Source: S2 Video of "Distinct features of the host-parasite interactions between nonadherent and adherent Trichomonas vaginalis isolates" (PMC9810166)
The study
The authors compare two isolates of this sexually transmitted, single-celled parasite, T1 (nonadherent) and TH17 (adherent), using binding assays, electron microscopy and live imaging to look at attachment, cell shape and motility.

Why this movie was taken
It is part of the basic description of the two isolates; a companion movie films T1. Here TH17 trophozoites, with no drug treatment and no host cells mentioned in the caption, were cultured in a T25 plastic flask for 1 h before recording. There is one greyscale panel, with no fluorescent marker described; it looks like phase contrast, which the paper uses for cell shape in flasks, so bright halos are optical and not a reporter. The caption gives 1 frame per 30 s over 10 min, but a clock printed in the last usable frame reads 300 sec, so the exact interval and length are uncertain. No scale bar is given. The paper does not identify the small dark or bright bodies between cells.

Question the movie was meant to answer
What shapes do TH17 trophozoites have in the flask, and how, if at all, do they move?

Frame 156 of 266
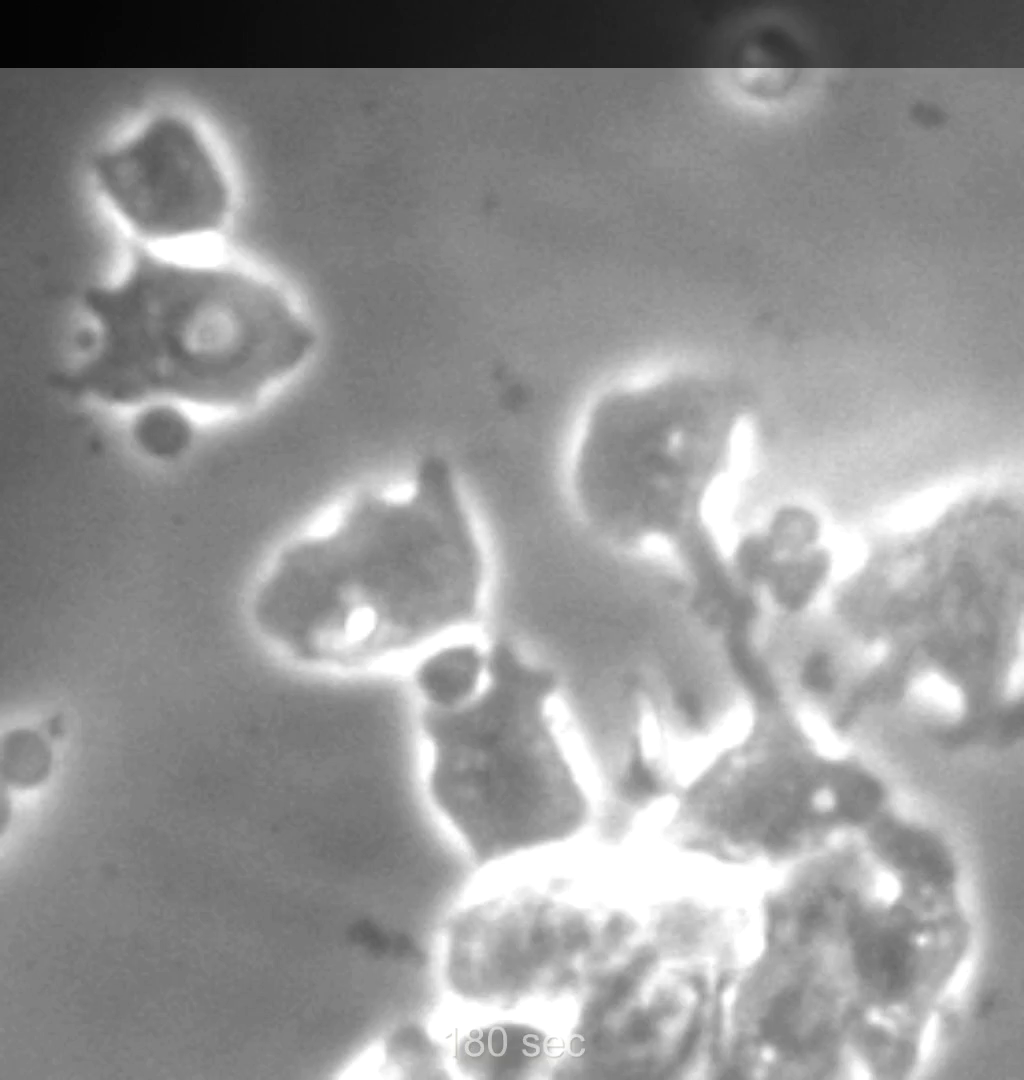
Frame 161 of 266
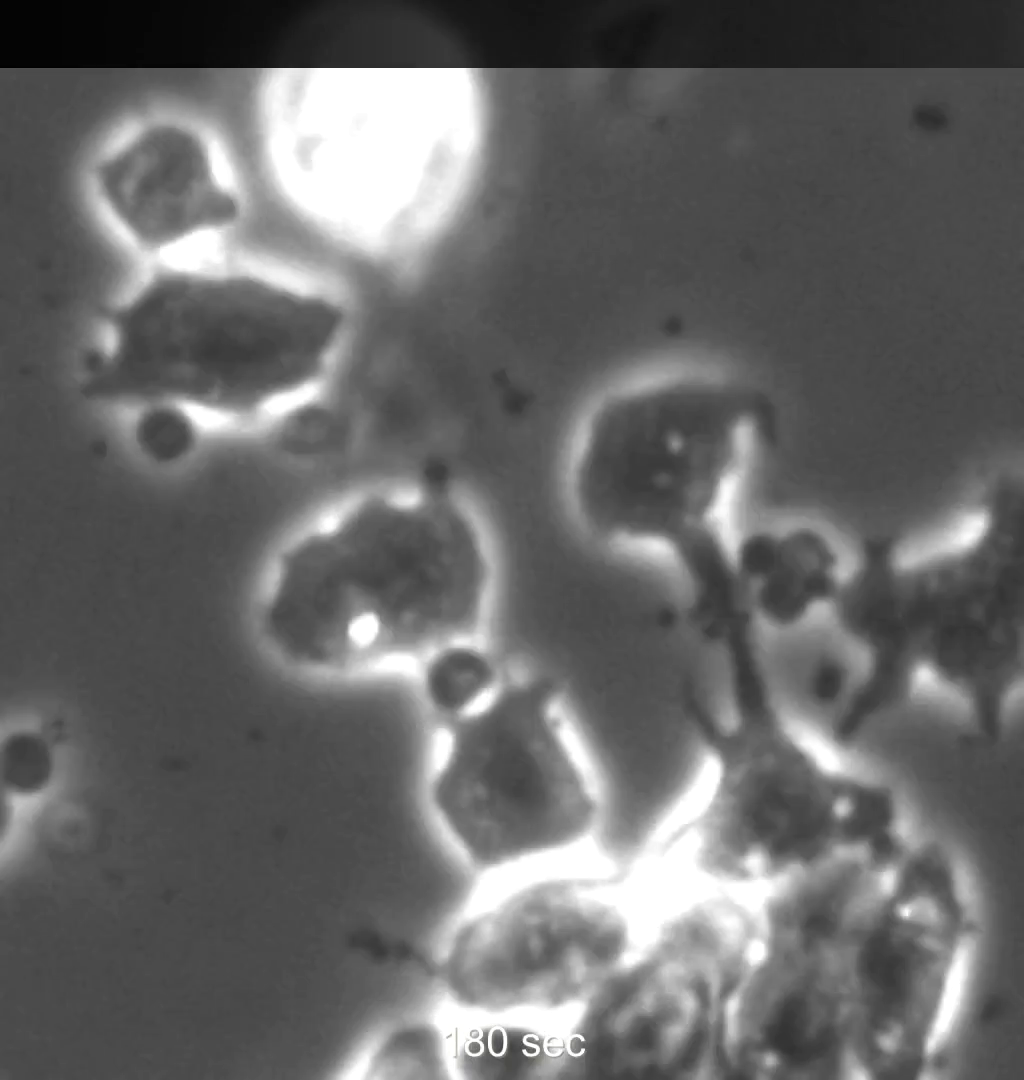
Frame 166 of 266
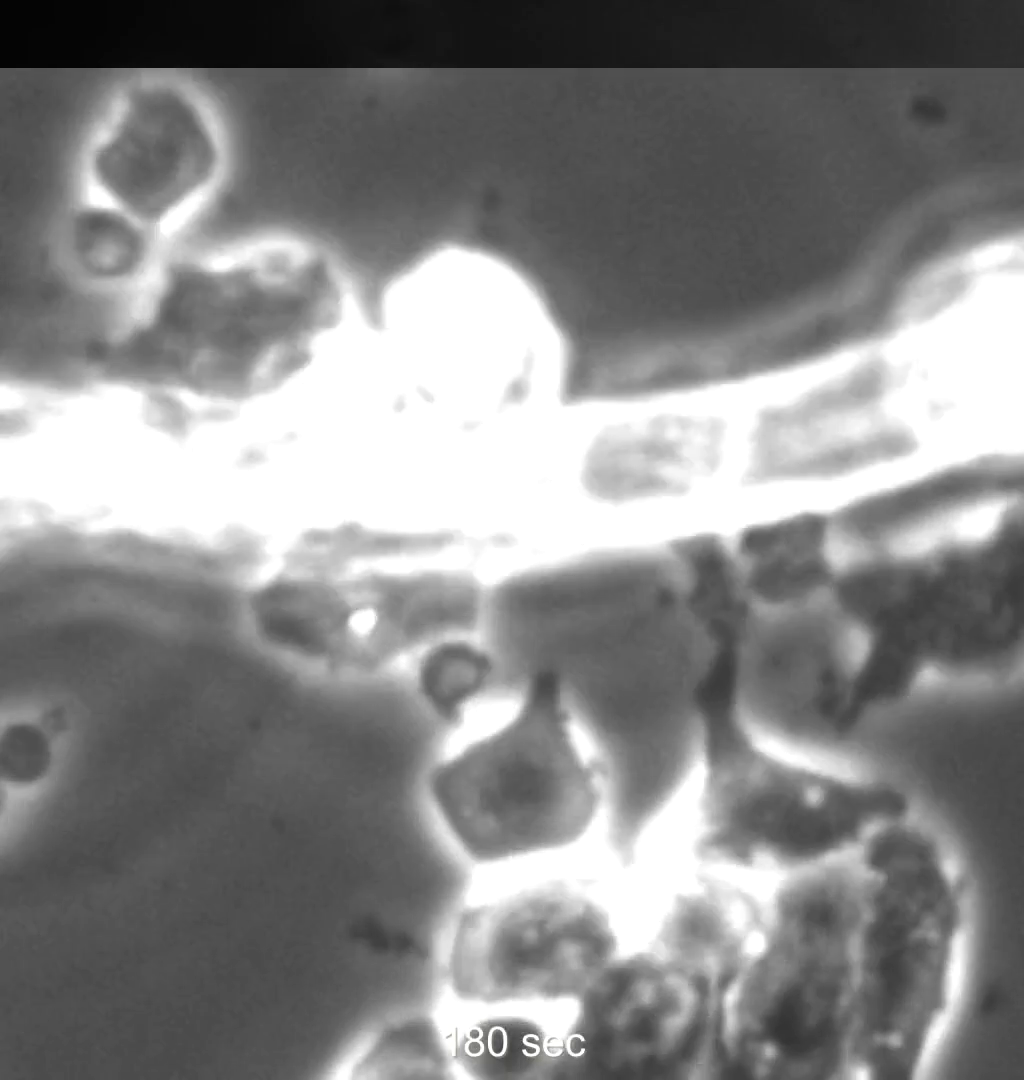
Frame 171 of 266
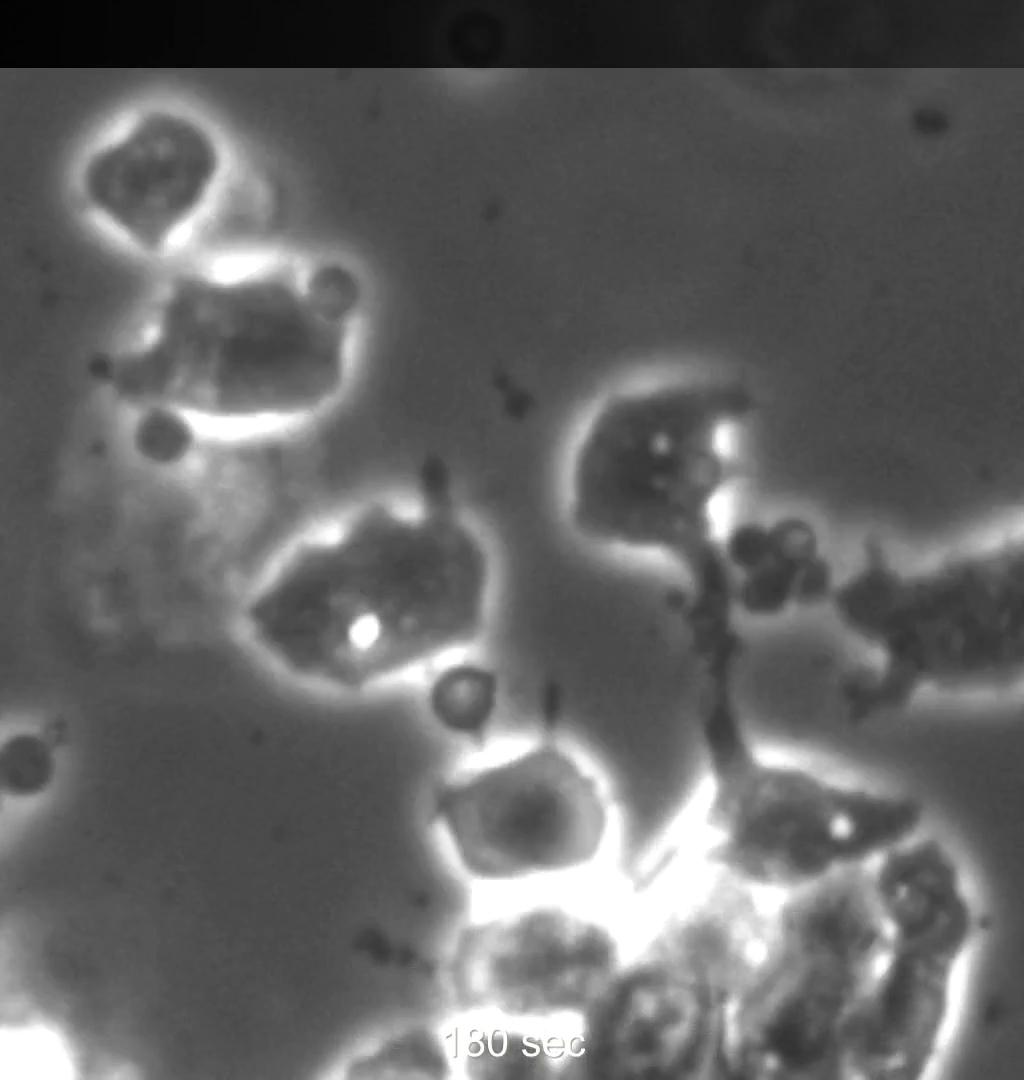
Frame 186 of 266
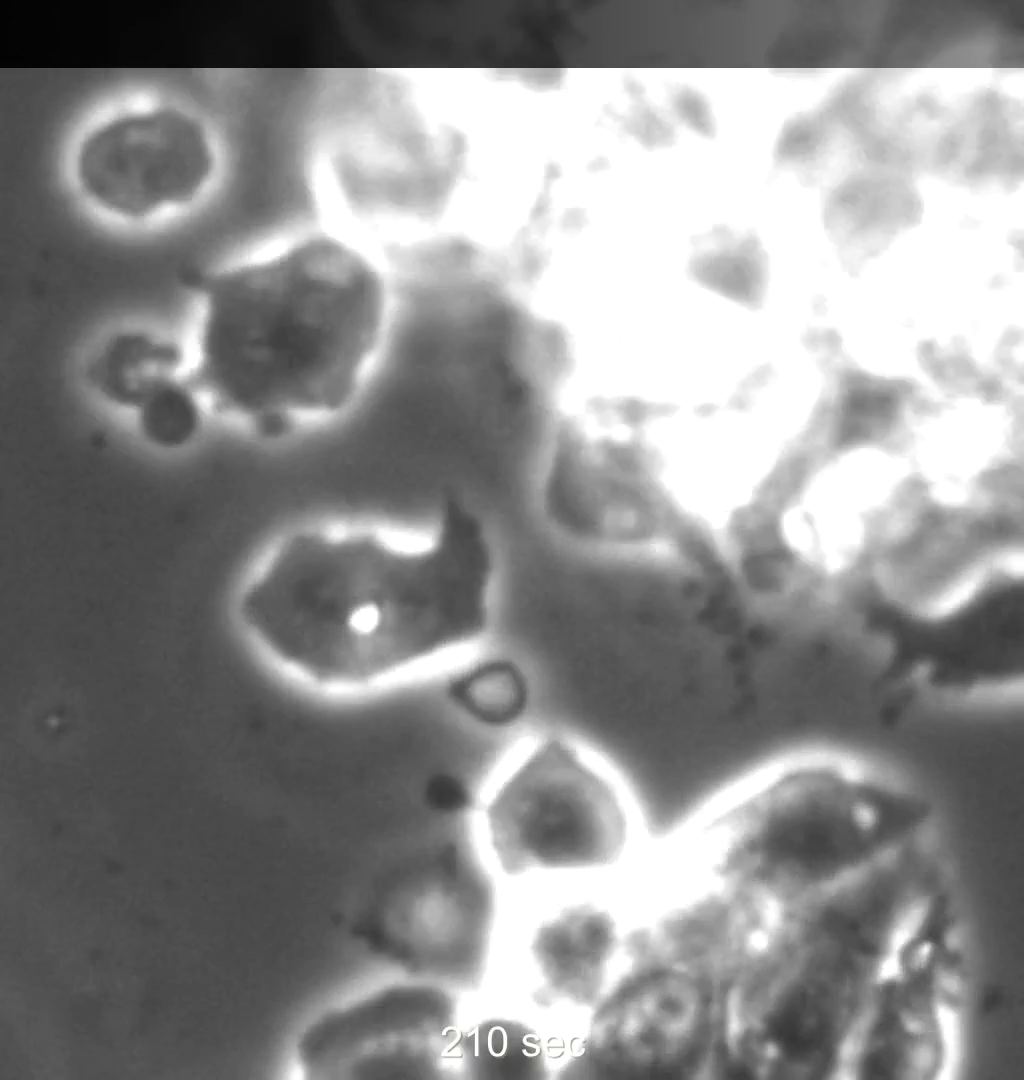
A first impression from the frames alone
A knob at a crawling trophozoite's rear becomes a separate body, then a ring-like sphere. The frames show a dark knobbly process at the cell's rear (155-171), then a separate granular body beside the fixed sphere as the cell advances (177-191), then a smooth ring-like sphere at that place (199-213). This suggests that some of the unidentified small spheres are pieces of trophozoite left behind during crawling that round up afterwards. Release of vesicles and membrane by T. vaginalis is known from other work, but a fragment this large, roughly a quarter of a cell width, would be a different scale of shedding. The alternative is a sphere that was always separate and had been overlapped by the cell.

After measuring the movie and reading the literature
Sphere behind crawling parasite: shedding not shown
In one event, a small body appears behind a crawling Trichomonas cell and later looks like a neat ring, but a ring of the same size lay beside the cell just beforehand, so an overlapped or carried sphere is more likely than a shed piece, although the ring cannot be followed from one place to the other.

The question is whether an amoeboid Trichomonas vaginalis cell left a piece of itself behind while crawling. The evidence is one event in one cell. The test that would settle it, following one object from before the event to after, cannot be done here: the window holds about thirteen independent images, and the key one is spoiled by a drifting bright strand.

What is seen is mostly as first described. A dark lobe lies at the cell's rear at 171, a granular patch at 176, a detached lobed body beside the long-standing dark sphere at 181-186, and a ring with bright contents from about 196.

The proposed meaning does not follow. The first reader said that a complete sphere outside the cell before 171 would refute it. One image, 166, shows one: a ring with a contour area of 3776 px, against 3725-4047 px for the later body. At 171 the lobe is already set off from the cell by a brighter band (114-129 against 84-94 on either side). The cell also carries other spheres on its edge. Uncovering a carried or overlapped sphere is enough to explain the pictures.

Rounding up is not diagnostic either. Of two other spheres followed, one goes from ring to three-cornered and back to ring, while the fixed one stays round. This control is imperfect, because that sphere first becomes clear between cells at 131 and its own origin is unseen. Spheres are in the field from the start, and one ring-like sphere appears in a sampled frame of the companion movie of T1, a nonadherent isolate whose cells stay round in the sampled frames. That suggests crawling is not needed for such spheres, but it does not say where they come from.

Evidence against my reading is real. The 171 lobe has the grey level of the cell, the detached body is unusually granular, and the 166 ring is seen at its position only once, so it may simply have floated away. I put carriage or overlap at about 58%, shedding at about 30%, and expulsion or drift at about 12%. These are judgements.

The paper does not mention the event in the passages searched, in Figures 4-7 or in S1 Fig. The nearest known work is vesicle release in parasite-only monolayers and migrasomes in crawling Dictyostelium. Nothing new is established. The missing time points, or labelled membrane and DNA with parasite-free medium as control, would decide it.

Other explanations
1. True shedding: a rear lobe pinched off and rounded up, about 30%. For: the body emerges where the rear lobe was; cell-like grey level at 171; granular and lobed at 181-186; a strand between two other cells also leaves remnants at 176-196 near x700 y600. Against: the 166 ring of matching size; the optical gap at 171; no neck in any image; reversible shape change in another sphere. Untested: membrane, cytoplasm or DNA content.

2. Expulsion of an ingested or pocketed sphere from the rear, about 8%. For: a bright rear pocket with a small dark dot at 151-161, and mobile bright discs in the cell at 107-156. Against: a bright round disc is still in the cell after separation (191-213), and the dot is far smaller than the body.

3. Unrelated material brought in by the passing strand, about 4%. For: flow at 166. Against: the body touches the cell at 176.

Judged out: dust on the optics (the body turns about the fixed sphere at 226-255) and compression noise (held frames differ by no more than about 0.07 grey level).

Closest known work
Nearest in this parasite: PMC10747464 (passages opened), T. vaginalis monolayers and clusters without host cells, with extracellular vesicles in large amounts without added calcium. Same: parasite-only culture on an inert surface, and vesicle release. Differs: fixed electron microscopy; no large rear fragment in the passages read.

PMC10270686 (passages opened): cytonemes and vesicles; defines microvesicles as 50-1000 nm. Differs: smaller, not tied to a crawling rear.

PMC10434240 (passages opened): same isolates, amoeboid migration by time lapse. No shed fragments in the passages read.

Nearest in kind: PMC12887596 (passages opened), migrasomes in crawling Dictyostelium; vesicles stay on trails as the cell moves on. Differs: organism, labelled membrane, formed along fibres.

PMC2645504 (abstract only): model of fragmentation of crawling cells. PMC13750659 and PMC5607515 (search results only): pseudocysts.

Left as new: nothing established; only the untested possibility of a large rear fragment in T. vaginalis.

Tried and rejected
- Tracking identity through 161-181: failed, because 166 is obscured and the images are sparse.
- Radial-profile diameters: unstable where bodies touch. Replaced by a closed contour, which still bridges necks at 181-186 and 201.
- Cell area before and after separation: not measured, because spreading would swamp a fragment.
- Sizes in micrometres: not given, no scale bar.
- Red-cell, serum or degenerating-cell identity of the spheres: considered, untestable here.
- S1, S5, S6 and S8 were sampled, not read frame by frame; rare shedding could have been missed, so their negatives are weak.
- No systematic census of spheres before and after crawling was made.

